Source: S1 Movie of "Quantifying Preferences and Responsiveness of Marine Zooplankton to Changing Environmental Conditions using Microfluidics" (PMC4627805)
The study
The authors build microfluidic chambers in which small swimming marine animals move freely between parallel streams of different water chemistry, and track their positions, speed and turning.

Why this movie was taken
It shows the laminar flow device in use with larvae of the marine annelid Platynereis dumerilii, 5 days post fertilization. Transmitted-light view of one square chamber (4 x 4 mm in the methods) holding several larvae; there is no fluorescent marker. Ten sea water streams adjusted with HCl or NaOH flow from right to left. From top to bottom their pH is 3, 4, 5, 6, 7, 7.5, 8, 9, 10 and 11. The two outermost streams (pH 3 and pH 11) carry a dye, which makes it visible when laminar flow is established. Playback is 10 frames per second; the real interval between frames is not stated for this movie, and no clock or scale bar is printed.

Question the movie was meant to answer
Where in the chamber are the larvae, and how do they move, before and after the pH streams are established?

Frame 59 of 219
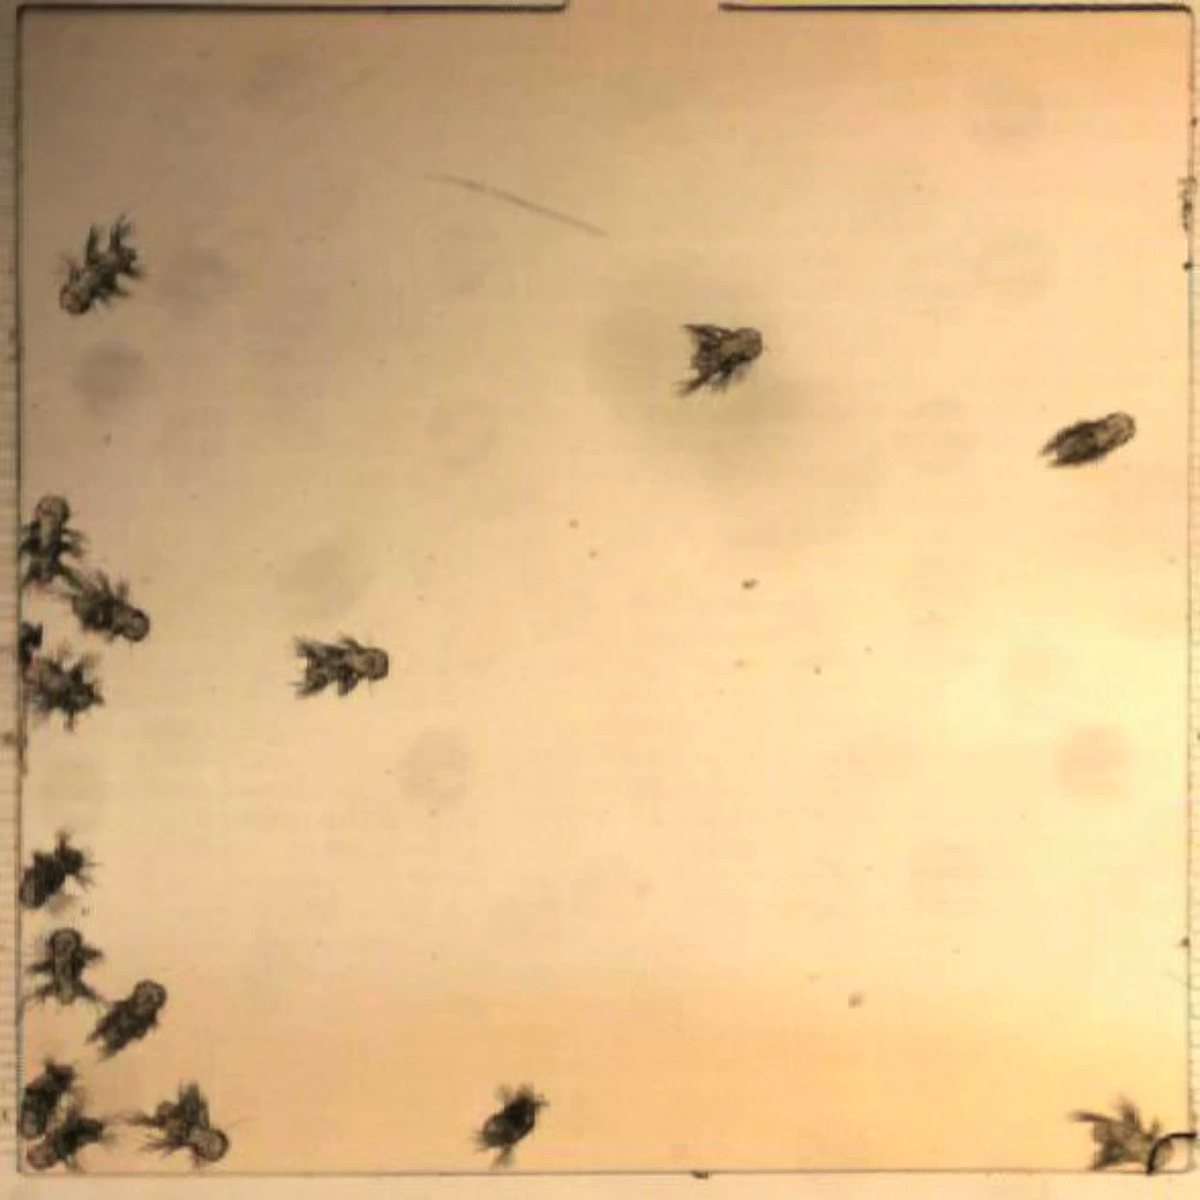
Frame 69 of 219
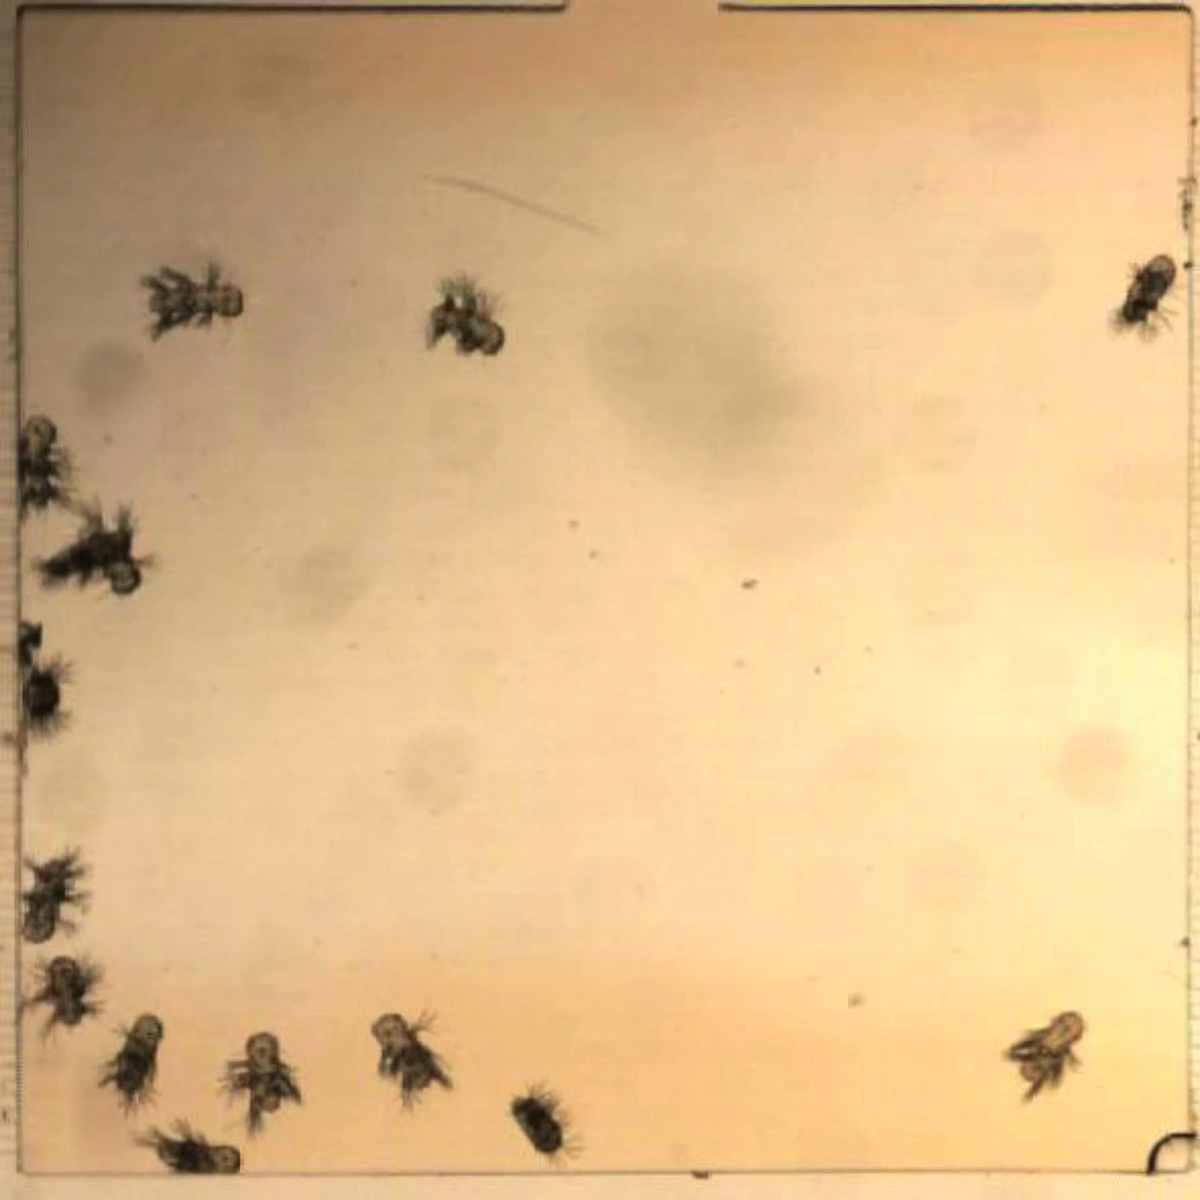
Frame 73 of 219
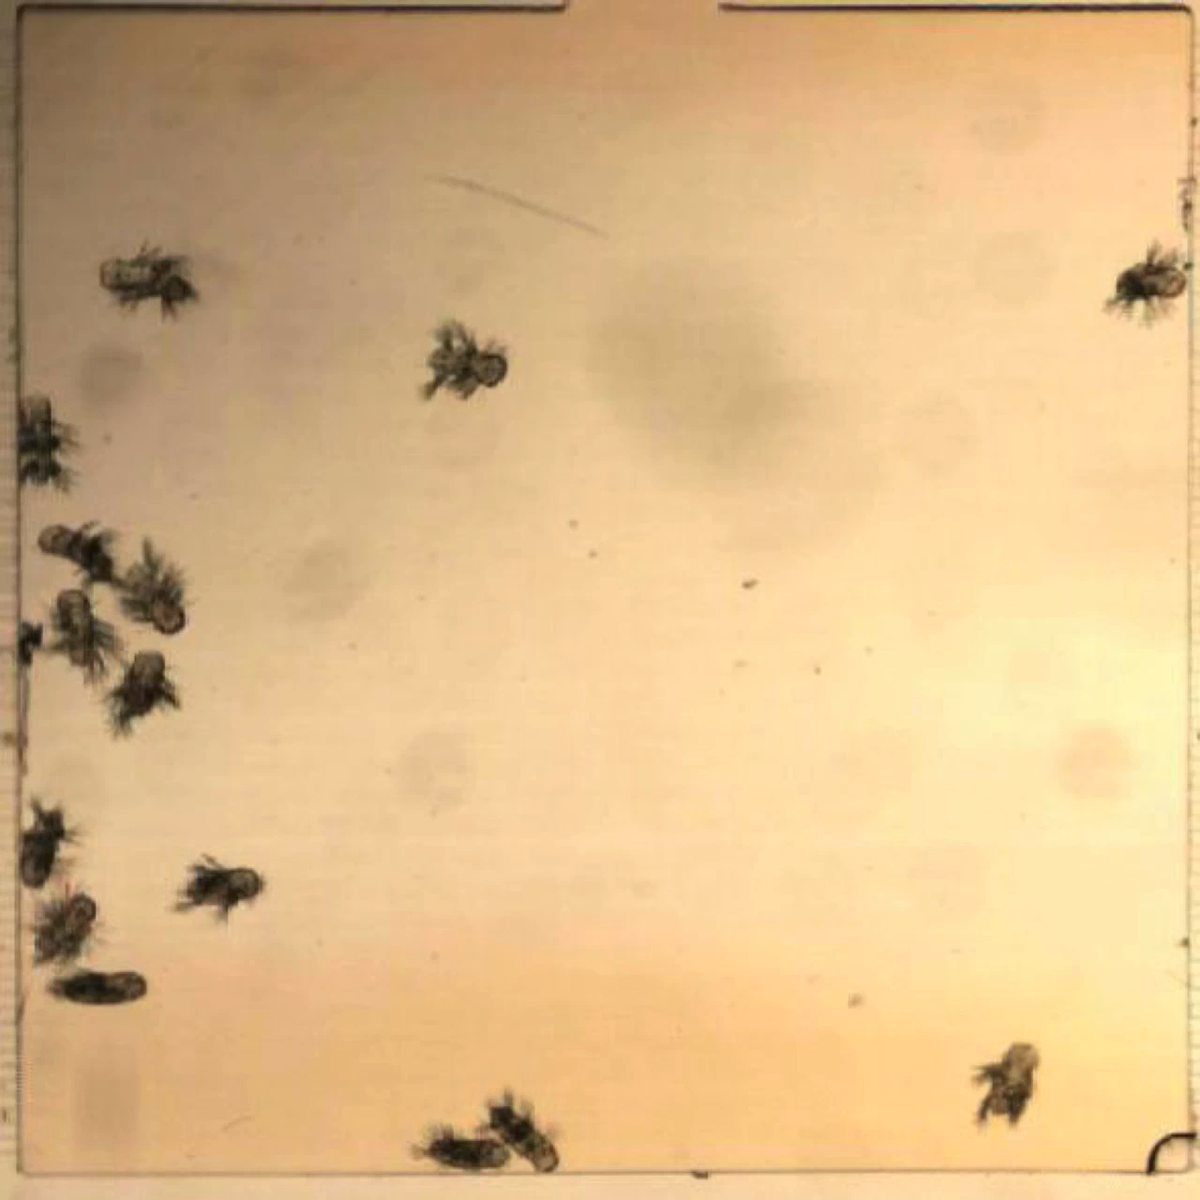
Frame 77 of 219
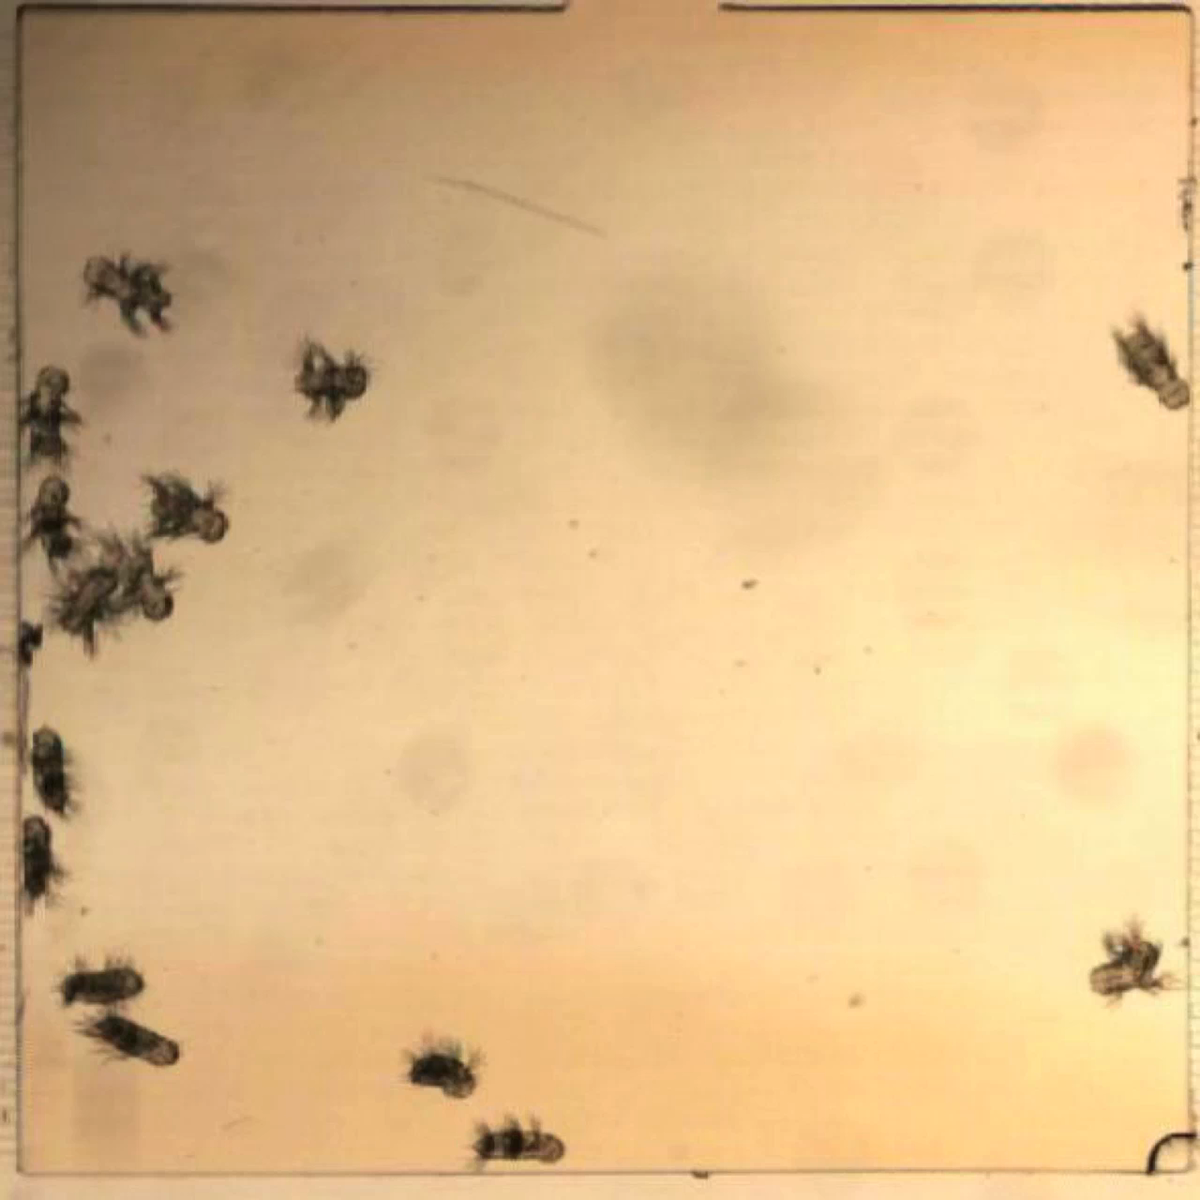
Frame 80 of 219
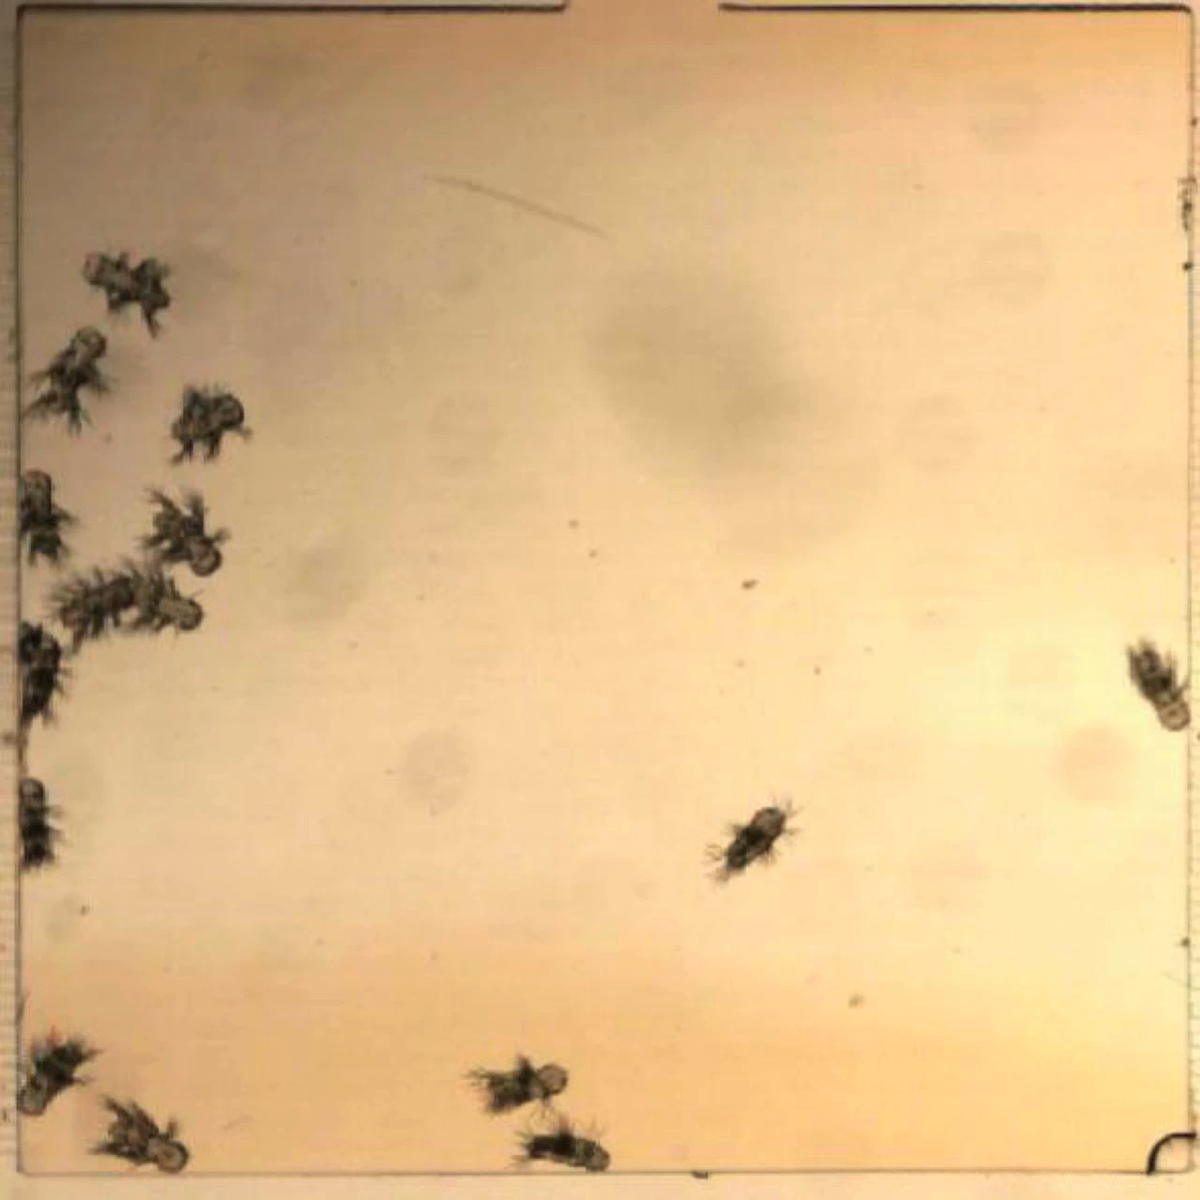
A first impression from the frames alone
Larvae line up head-inward inside the alkaline dye and then leave, while larvae far from it hardly move. Seen: at 69 three larvae in the lower band stand side by side with heads toward mid-chamber; by 73 the lower downstream animals have shifted inward, while the three animals highest in open water are near their previous places. This acts as an internal control: a skipped stretch of time or general flow surge should displace upper animals too. Inference: a local trigger, such as alkali reaching a sensory or physiological threshold, or a local change in flow, could reorient several larvae together. Six larvae tolerated the forming band, so delay or cumulative exposure would be part of it.

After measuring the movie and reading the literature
Four of seven larvae leave alkaline water together
In one movie, four of the seven worm larvae in the forming alkaline stream moved inward to or past its edge within about four frames while three stayed, just after the opposite acid stream appeared and while the alkaline stream was widening; the source paper already describes this avoidance in general terms.

The tests that would identify the cause (dye-only water, reversed streams, passive beads, a pH readout) are not in these files. What follows is one event in one movie, with its cause untested.

Many Platynereis larvae start in the lower downstream corner, where the pH 11 stream will form. At frame 69 seven larvae are in that band. Four move inward over the next four frames, by roughly 600 um on average; three stay. The drop in the deep band, about 3.4 larvae' worth of area, is the largest in the film. Other bands of the same height never lose more than 1.9, and a simple random model never matched it in 5000 runs. That model was applied after the event had been chosen.

The head-inward line is also there. Five larvae point inward at 69, against at most about two in 17 earlier frames. But heading did not predict leaving: three of those five went inward and two returned to the wall. Nor did the movers all leave. At 73 one is well clear and three are around the dye edge, and occupancy partly recovers by 77-80 before the band slowly empties. The upper larvae are quiet only from 69 onward: one jumps about 180 px just before, so they rule out skipped time at 69-70 but are a weak behavioural control.

The stills hid that the streams were changing. Acid dye at the top first appears at about 58-62, and the alkaline edge creeps inward from about 59 to 77, then retreats. The larvae outrun the edge about tenfold, so it did not carry them. A shared change in their water could make independent animals leave together. Whether the cue was alkali, its spread or the flow is not known.

The paper already reports fast swimming from adverse margins toward the middle, tumbling there, and a stable distribution 10 +/- 7 s after laminar flow, with speeds in Fig 2A. If frames are 1 s apart, as 300 frames in 5 minutes implies, the move begins 8-10 s after acid dye appears. That interval is inferred.

The steady stay before the exit is compatible with a threshold or cumulative exposure, but dose, time and flow are confounded, and three larvae did not respond. S2 has no pH dye, and its own steps reach -3.9 to -4.8 SD. All five figures were seen; the pictures in S1 File could not be opened. Searches found no closer report. I score this as published avoidance caught during set-up, with only its timing in a few larvae unreported in what I could read.

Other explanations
1. Mechanical trigger, a change in flow during stream set-up (about 15%). For: stream geometry changed at that time. Against: upper animals stayed and three lower ones did too. No free beads; the fibre near the top is stuck after about frame 44.
2. Cumulative exposure or delayed threshold (about 10%). For: steady occupancy for about 45 frames after lower dye became visible at about 20. Against: dye was still building until about 45-60 and the band then widened, so dose, time and flow are confounded; three of seven did not leave.
3. Chance coincidence of independent swimmers (about 7%). For: S2 has steps of -3.9 to -4.8 SD; only four larvae; selected after the fact. Against: no other band of this film falls by more than 1.9 larvae, and the AR(1) null gives 0 of 5000.
4. Passive transport, skipped time or splice (under 3%). Dye edge is slow and continuous; three band larvae stay low; upper larvae barely move from 69 to 70; frame difference there is 6.19, but 6.31 at 12-13.

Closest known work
Nearest, opened: PMC4627805 (source). Same: directed fast swimming from extreme-pH margins to the middle on a similar delay, with slow movement in preferred water. Left as new: only that 4 of 7 larvae in one film went within a few frames during stream set-up, which is timing detail of one event.
PMC6223215 (opened, word search only): Platynereis head chemosensory imaging with alcohols, esters, amino acids and sugars; no alkaline escape in the passages returned.
Not opened, abstracts only: PMC2857684, sodium hydroxide on decapod antennae caused no change in behaviour; PMC6294549, Platynereis larvae startle to vibration, relevant to the mechanical rival but not directed swimming; PMC6451338, hypoxia-evoked escape in Capitella.

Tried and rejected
An automatic head/tail classifier was rejected: on frame 69 it reversed obvious heads. Its output did not show the alignment (mean inward component -0.10 at 69), but since it fails on visible cases that null does not count. Headings are by eye; a shuffled sheet was made, but frame 69 was recognisable. Blob linking was not used because larvae touch. One-larva area (488 px of the 400-px frame) is a median, so equivalents are approximate. Later dye-edge pulses near 110 and 126 were checked for repeat exits: occupancy went 1.7 to 0.8 (107-110 to 111-116) and 1.4 to 0.9 (124-128 to 129-134), about one larva or less, too few to test. The faint rectangle at lower left from about frame 68 looks like a compression ghost. S2 was not used as a pH control. My first draft said two wall larvae had simply stayed; one of them had been heading inward at 69 and turned back, now corrected.

